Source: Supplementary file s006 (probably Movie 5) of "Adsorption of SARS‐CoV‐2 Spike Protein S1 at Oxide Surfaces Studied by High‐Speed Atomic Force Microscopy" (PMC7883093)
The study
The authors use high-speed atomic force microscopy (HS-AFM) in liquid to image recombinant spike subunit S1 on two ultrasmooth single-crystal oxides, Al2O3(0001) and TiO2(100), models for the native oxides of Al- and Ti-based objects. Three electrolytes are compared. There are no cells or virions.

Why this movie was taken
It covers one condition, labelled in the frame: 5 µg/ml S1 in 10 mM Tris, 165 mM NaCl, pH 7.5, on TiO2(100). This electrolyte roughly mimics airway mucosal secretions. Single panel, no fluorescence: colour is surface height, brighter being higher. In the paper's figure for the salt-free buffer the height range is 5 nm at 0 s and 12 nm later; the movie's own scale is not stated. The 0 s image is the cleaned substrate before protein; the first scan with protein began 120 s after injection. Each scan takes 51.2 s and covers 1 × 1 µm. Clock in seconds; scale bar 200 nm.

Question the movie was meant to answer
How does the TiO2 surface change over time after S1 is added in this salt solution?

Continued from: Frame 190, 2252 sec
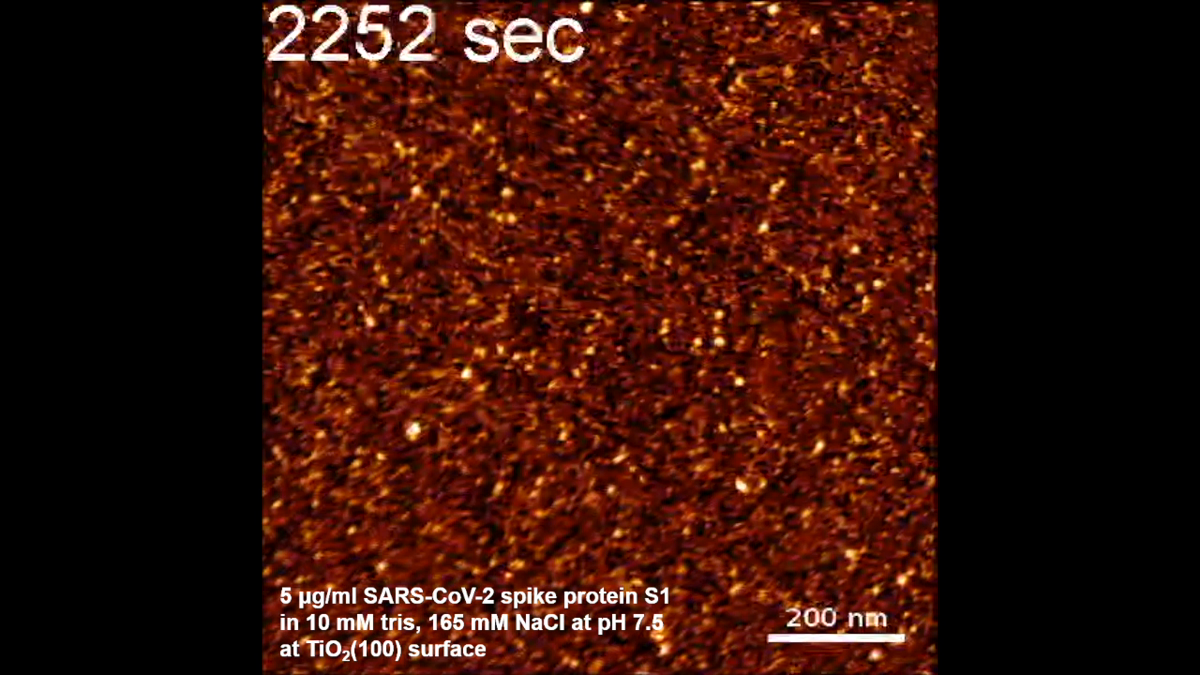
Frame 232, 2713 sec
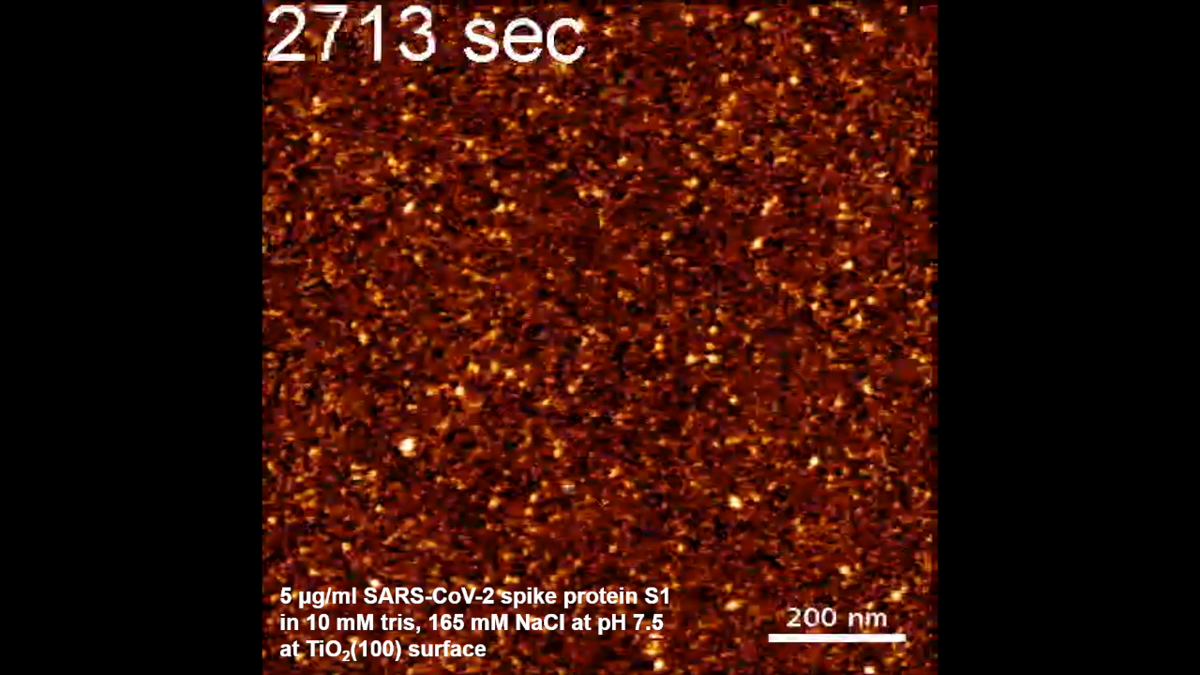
The S1 layer remains near saturation, with slow turnover limited to a few taller particles. After a shared drift of about 25 nm over 461 s, the central cluster, the row above it, the lower pair of the trio and over nine in ten other tall particles keep their arrangement. The particle that landed high above the cluster at 1996 s holds its place too. The central cluster has now lasted about 43 min; from 2406 s it is round and about as broad as at 1996–2150 s, which modestly favours some real gain or sideways spreading of its protein.

Above the row, a particle that was single through 2406 s has a close neighbour at 2508, 2560 and 2713 s. Nearby particles do not double, so a tip artefact is unlikely; S1 probably landed there from solution, although a cluster loosening into two is possible. The lower-right cluster's companion dims slightly from 2611 s, too little to establish detachment.

The particle below the trio persists but looks lower, leaving fresh adsorption at 2252 s unproven. The layer's smearing at 2662 s reverses within one scan and follows the regular compression rhythm, so it does not mean protein disorder.

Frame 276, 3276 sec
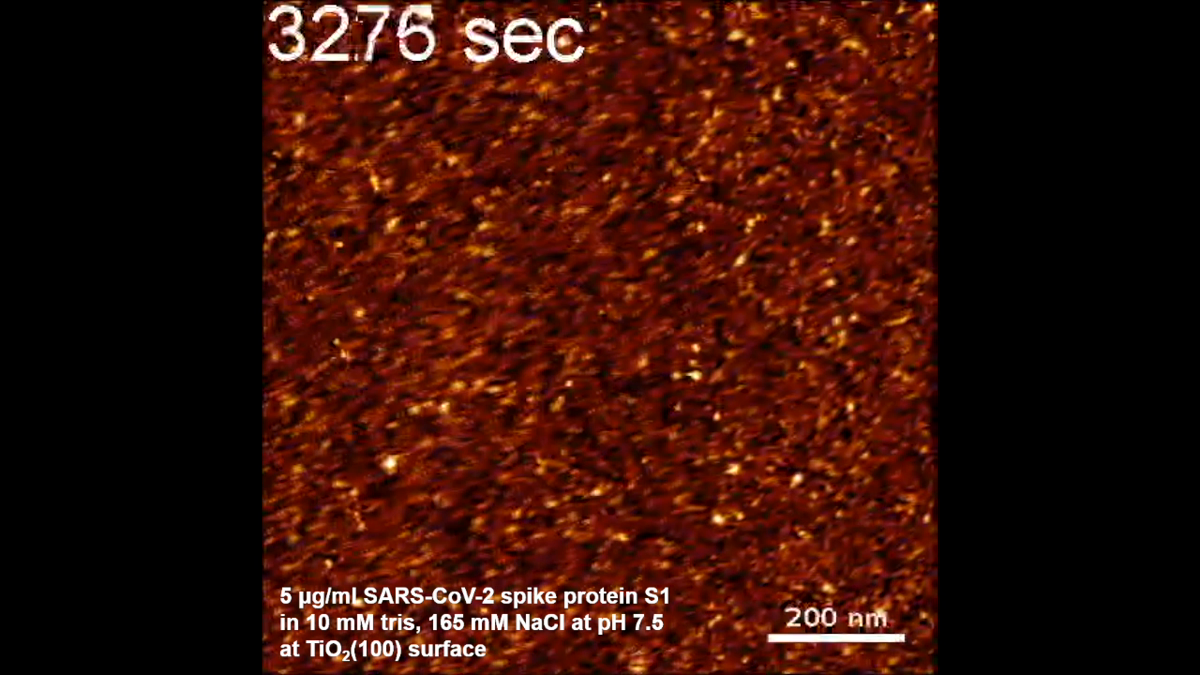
The S1 layer remains near saturation on TiO2, and its taller particles are still mostly bound. After a shared drift of about 35 nm over 563 s, the central cluster, the tall row member above it, the trio and the main lower-right clusters keep their arrangement. If they typically left within this time, more than half should be gone. The central cluster has now lasted about 53 min. It looks smaller at 3276 s, but it lies in the smeared part of the layer, so protein loss is unproven.

That oblique smearing also appeared at 3072 s and was gone by 3174 s, and it recurs every fourth scan, so it is compression and not S1 aligning or rearranging.

Between the central cluster and the lower-right clusters, a particle becomes tall at 3072 s and persists, weaker, to 3276 s; S1 probably landed there. Beside the lower-right clusters, a particle that was already present but modest is taller at 3276 s, which may be S1 binding on bound protein, though one scan cannot establish it. The neighbour noted above the row is no longer resolved from 2816 s, so it detached, merged or flattened.

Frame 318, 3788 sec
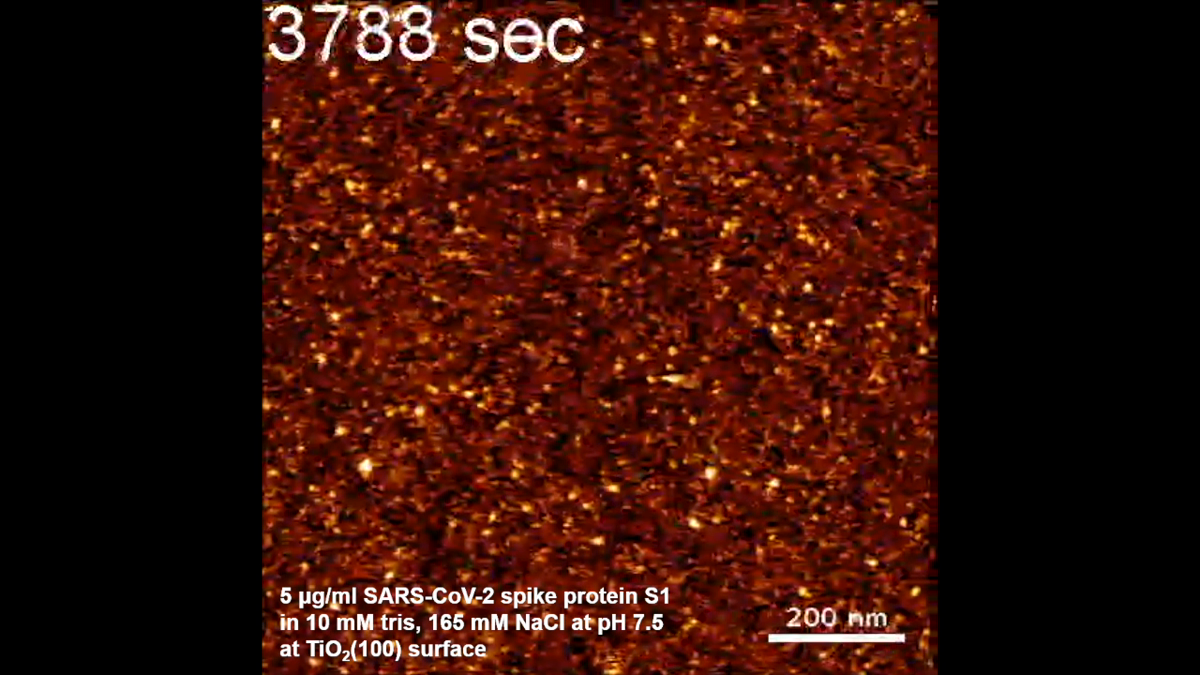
The S1 layer remains near saturation on TiO2, while a few taller particles change. After a shared drift of about 35 nm over 512 s, the central cluster, the row above it and the lower-right clusters keep their arrangement. The central cluster regains its size by 3328 s, so its smaller look at 3276 s was lost resolution, not protein loss. It has now lasted about 61 min.

Above the lower-right clusters, one particle is drawn out along the scan lines by 3430 s and stays so to 3788 s, while its neighbours remain round. The drift also jumps and briefly reverses at 3430–3481 s, so a mechanical disturbance probably loosened or displaced S1 there, leaving protein that each tip pass nudges. Spread protein could look similar.

Just above and left of the central cluster, a particle is absent at 3276 s, present at 3328 s and tall in every later scan. S1 probably landed there, or bound S1 became taller. The particle beside the lower-right clusters also keeps its added height, favouring late binding on protein already there. Exchange within the crowded layer remains only partly resolved.

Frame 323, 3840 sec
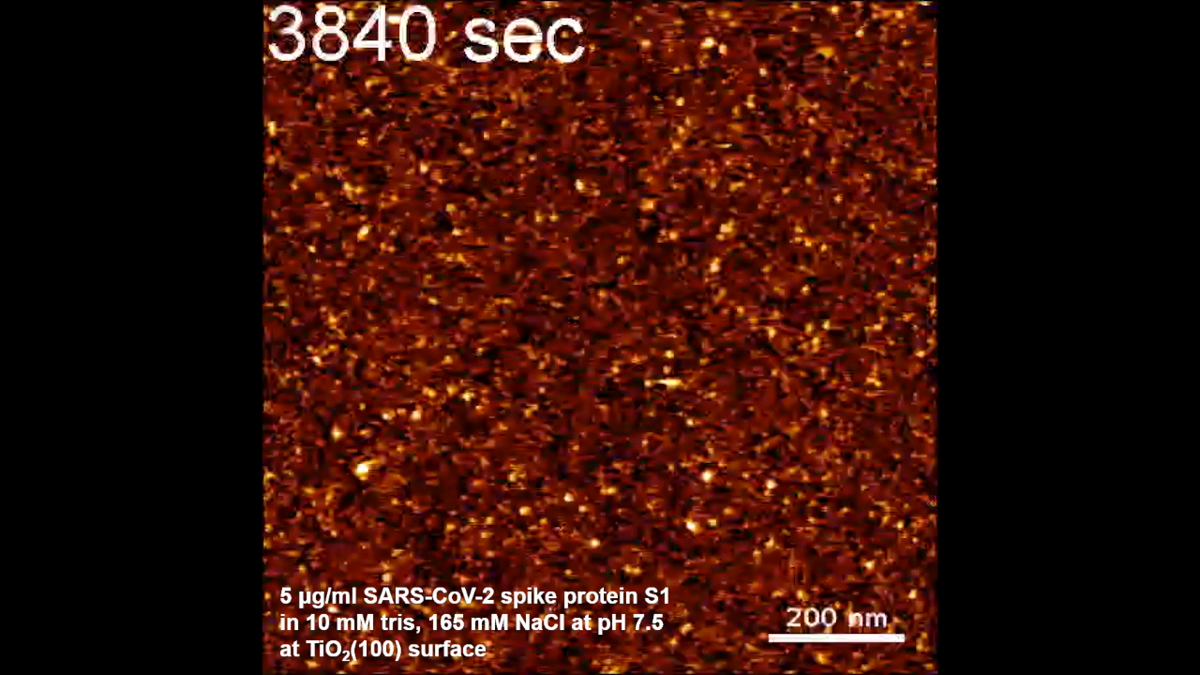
The S1 layer stays near saturation on TiO2 through this single further scan, with no sign of bulk desorption, clustering or a second layer. After a shared drift of only about 5 nm, the central cluster, now followed for about 62 min, keeps its place, as do the tall row member above it, the particle at its upper left and the lower-right clusters. Nearly all other tall particles match as well.

The drawn-out particle above those clusters keeps its position and streak, but the faint skirt on one side has mostly gone. A loosely held part of S1 may have been moved or removed by the tip. However, movie compression refreshes its fine detail at this scan, so the skirt could also have been carried over from earlier ones.

The central cluster gains a lobe, and a particle to the left of the lower-right clusters, already present before, looks taller. S1 may have bound at both sites, but the same refresh, altered tip contact or sharper imaging could produce either change, so neither counts as an event.

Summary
S1 molecules diffuse from solution to the TiO2 and bind, probably through many weak contacts, which 165 mM NaCl does not abolish. The crystal is nearly bare at 0 s. By the first protein scan, at 51 s on the clock (begun 120 s after injection), about 3,000 closely packed grains per µm² cover it. The dark gaps shrink until about 512 s; coverage then stays near saturation to 3840 s, probably because little accessible oxide remains. The low grains keep losing relief, by about half from 51 s to the end and mostly before 2600 s, as later S1 fills gaps, bound S1 spreads or the tip blunts. The apparent bare area at 614 s was lost tip tracking.

Once bound, the taller particles barely move relative to one another. From 768 to 3840 s they drift together by about 240 nm, and most tall particles that stay in view remain. Turnover is slow and local, with appearances and losses roughly balanced. Several tall particles, including the tall row member above the central cluster, first appear around the 614 s fault and then persist. No second layer or spreading aggregation develops.

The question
S1 rapidly converts TiO2 from a nearly bare surface into a dense, disordered and long-lasting protein layer, with no visible bulk desorption for about an hour. The movie answers this clearly for the overall course: 0 and 51 s show the transition, 51–512 s the slowing, and 768–3840 s the plateau with slow smoothing. The same study's companion movie in the same salt on Al2O3 shows only sparse particles at 460 s and a dense layer by 1536 s, so the oxide strongly affects the rate. A later review of this study also cites formation times of about 200 s on titania without added salt and 4000 s in 165 mM NaCl, especially on alumina (PMC9604293).

It answers only partly for mechanism. The fastest uptake came before the first protein scan. The low-grain pattern matches well above chance from scan to scan and fades over tens of minutes, so the lower layer is not rapidly replaced, but single molecules cannot be followed. Movie compression carries detail across groups of four scans and blurs every fourth one, which limits small-scale claims. With no stated height scale, spreading cannot be measured.

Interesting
1. A few tall particles arrive late in an otherwise saturated layer. The clearest appear below the central cluster at 972 s, high above it at 1996 s and at its upper left at 3328 s, and stay for as long as they can be followed. The particle above the row instead appears by 819 s and is lost by 1382 s. S1 may fill rare gaps or bind onto other S1. Confidence is high that these changes are real, low on mechanism. Rinsing with protein-free buffer, then adding labelled S1, would test for late binding and exchange.

2. Several tall particles appear just as the tip loses and regains tracking at 614–665 s, and one trio member becomes drawn out at 3430 s as the drift jumps. The tip may deposit or loosen S1. Confidence is low to moderate. Varying scan force, speed and direction, and comparing with an unscanned area, would test it.

3. The central cluster is followed from 102 s to the end and is somewhat broader, but no taller, in most scans after 1996 s than in the preceding 400 s. It could be a multiply anchored S1 oligomer, or protein on a contaminant; drift carried its site in from outside the early field, so the 0 s image cannot tell. Confidence is high for persistence, low for growth and identity. Drift-corrected prescans and size-fractionated S1 would help.

